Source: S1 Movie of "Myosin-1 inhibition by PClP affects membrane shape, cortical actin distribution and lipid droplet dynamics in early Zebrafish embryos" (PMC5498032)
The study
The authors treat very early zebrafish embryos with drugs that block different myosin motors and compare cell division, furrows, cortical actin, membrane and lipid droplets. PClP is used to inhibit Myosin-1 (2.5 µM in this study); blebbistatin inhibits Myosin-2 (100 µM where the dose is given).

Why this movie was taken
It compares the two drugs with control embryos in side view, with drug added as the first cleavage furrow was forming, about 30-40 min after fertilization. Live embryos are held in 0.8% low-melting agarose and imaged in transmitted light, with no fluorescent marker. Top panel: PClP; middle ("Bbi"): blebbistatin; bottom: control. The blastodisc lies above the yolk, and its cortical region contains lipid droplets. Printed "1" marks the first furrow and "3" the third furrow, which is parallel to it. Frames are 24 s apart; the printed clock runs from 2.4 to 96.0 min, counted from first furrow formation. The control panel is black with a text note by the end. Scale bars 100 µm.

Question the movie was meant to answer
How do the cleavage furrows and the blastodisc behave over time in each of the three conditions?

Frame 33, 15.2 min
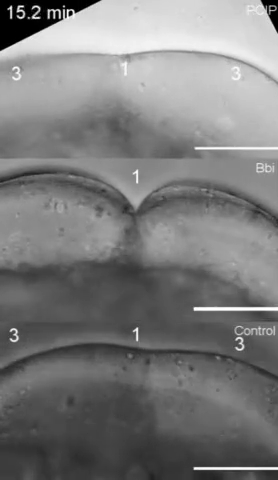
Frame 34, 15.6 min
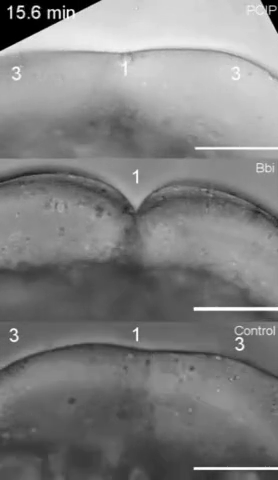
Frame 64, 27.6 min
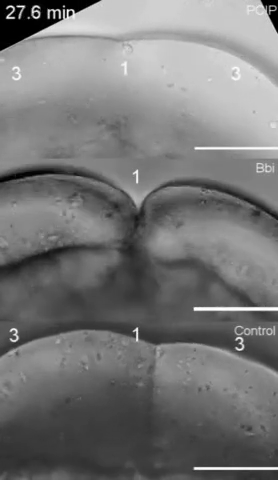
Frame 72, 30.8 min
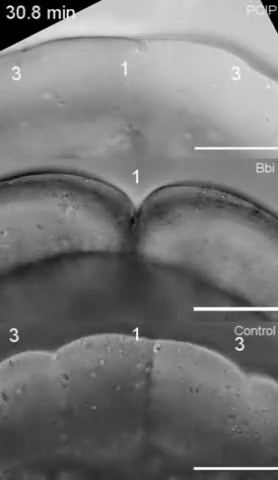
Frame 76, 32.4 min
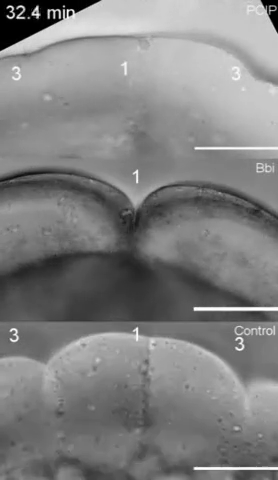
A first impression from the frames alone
The two drugs send blastodisc thickness in opposite directions. Frames: the PClP blastodisc grows from very roughly 65 µm near furrow 1 at 10 min to about 100 µm by 60 min and stays tall and domed although its third furrows fade. The blebbistatin left blastomere thins from about 125 to 75-90 µm over the first 45 min and does not regain its starting depth. Knowledge: cytoplasm streams from the zebrafish yolk into the blastodisc during cleavage, and actomyosin contributes. Inference: Myosin-1 inhibition may spare cytoplasmic segregation and doming while weakening furrows, whereas loss of Myosin-2 contractility may let the blastodisc slump or lose its supply. That would separate blastodisc growth from furrow stability. Blurred yolk edges, tilt and spreading out of plane make the thickness values approximate.

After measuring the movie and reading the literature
Opposite cap thickness trends, one embryo per drug
In one filmed zebrafish embryo per drug the cytoplasmic cap outline thins under the Myosin-2 drug and rises in its middle under the Myosin-1 drug, but the authors' own eight-embryo plot shows the Myosin-1 drug finally shrinking the cap, and no second blastodisc measurement exists here for the Myosin-2 drug, so an opposite drug effect is not shown.

Three things must come first. There is one embryo per drug. No other blebbistatin embryo in the movies gives a usable thickness. And I could not test roll or refocusing directly.

During early cleavage the zebrafish blastodisc normally thickens as cytoplasm arrives from the yolk (established knowledge). The first reader saw it growing under the Myosin-1 inhibitor PClP and thinning under the Myosin-2 inhibitor blebbistatin.

The blebbistatin thinning is there. All 8 positions lose depth between 10 and 50 min and remain below their starting depth at 96 min, whatever edge setting is used. Mean depth goes from 115 to 72 µm and ends at 84 µm. The surface is almost still; the yolk edge rises. Splices explain little of it. The fall is not steady, with mean depth back to 104 µm at 32 min and 94 µm at 66 min.

The PClP rise is there in the middle of the embryo, in 3 of 6 positions, between 10 and 61 min, and it lasts. The outer three change by 15 µm or less. My first explanation, a closing furrow notch, fails after 10 min because the notch is then only 5 px deep. Spliced frames hold 40-50% of the central surface rise. Doming without added volume is possible but untested.

Does this amount to opposite drug effects? For PClP the paper has a better test: in eight embryos height rises with controls to 195 µm, then falls to 151 µm while controls reach 236 µm. The filmed embryo rises when that mean is falling. SEM, S1 Fig F and Fig 4F also show flattening. For blebbistatin the paper gives no height; one whole-embryo series stays domed by eye, and the S4 close-up is too noisy to decide.

An untreated embryo helps. In the S5 control, in the one column that traced properly, depth falls from 289 to 241 px and then reaches 344 px. A rising yolk edge is therefore not specific to blebbistatin, although this swing is smaller, about 17% against 37%, and it recovers. The S1 control could not be traced.

I conclude, at about 55%, that the opposite trends are outline changes in single embryos. The PClP half of the interpretation is contradicted by the authors' data; the blebbistatin half, including slump or lost supply, is untested. What remains new is thinning in 1 blebbistatin embryo. Volumes from several embryos are needed. Timing also needs care: the same PClP embryo in S5 carries a clock about three times slower.

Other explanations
1. Myosin-2 loss thins the blastodisc (slump or reduced supply): about 15-20%. For: 8 of 8 columns in 1 embryo. Against: partial recoveries; S1 Fig G stays domed (n = 1, by eye). S4 cannot decide (edge scatters 95-154 px). Flow and volume not measured.
2. Myosin-1 inhibition spares sustained blastodisc growth: about 10%. For: central rise in 3 of 6 columns of 1 embryo, still present at 96 min; early rise shared with controls in the n = 8 plot. Against: later fall in the n = 8 plot; flat, partly sunken surface by SEM, S1 Fig F and low 2 h profiles in Fig 4F.
3. Central doming of the PClP embryo without added volume, as the outer columns change little: about 25% as the account of that panel; not tested, needs 3D.
4. Cell-cycle-linked yolk movement, present with and without drug: about 15%. For: three high points 24-27 min apart under blebbistatin and one rise and fall in a control. Against: too few cycles; refocusing not excluded.
5. Splices alone: under 5% for blebbistatin, at most a partial cause for PClP.
(These overlap and do not sum to 100.)

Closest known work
PMC5498032 (source, opened) is nearest: same embryos; early PClP rise is the same, later trend opposite (n = 8). Left as new: only the blebbistatin thinning, in 1 embryo. PMC4650301 (opened by keyword passages): blebbistatin lowers lipid-droplet recruitment to the early zebrafish blastodisc; no blastodisc thickness in those passages. PMC13640693 (preprint, keyword passages): Myosin-2 inhibition slows pre-cleavage cytoplasmic movements in egg extract, with medaka embryos also imaged; no blastodisc height. PMC12916326 and PMC2686166: not opened, openings seen in search only. Searches 30-33, 35, 38 found no blastodisc height under blebbistatin, but they cover only open titles and abstracts.

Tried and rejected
Notch closing as the main cause of the PClP rise: rejected after frame 21. Splices as cause of blebbistatin thinning: rejected in 7 of 8 columns. Automatic tracing of S1 control: failed (23, 34). S5 control as a positive case: 1 of 3 columns valid; it shows a swing and a net gain, in pixels only. S5 PClP as a replicate: same embryo as S1, correlation 0.80-0.94 over frames 1-141. S4 and S6: edge too noisy or diffuse (28, 37). Absolute comparison with Fig 1Eii: dropped, bar cut off. First script failed.

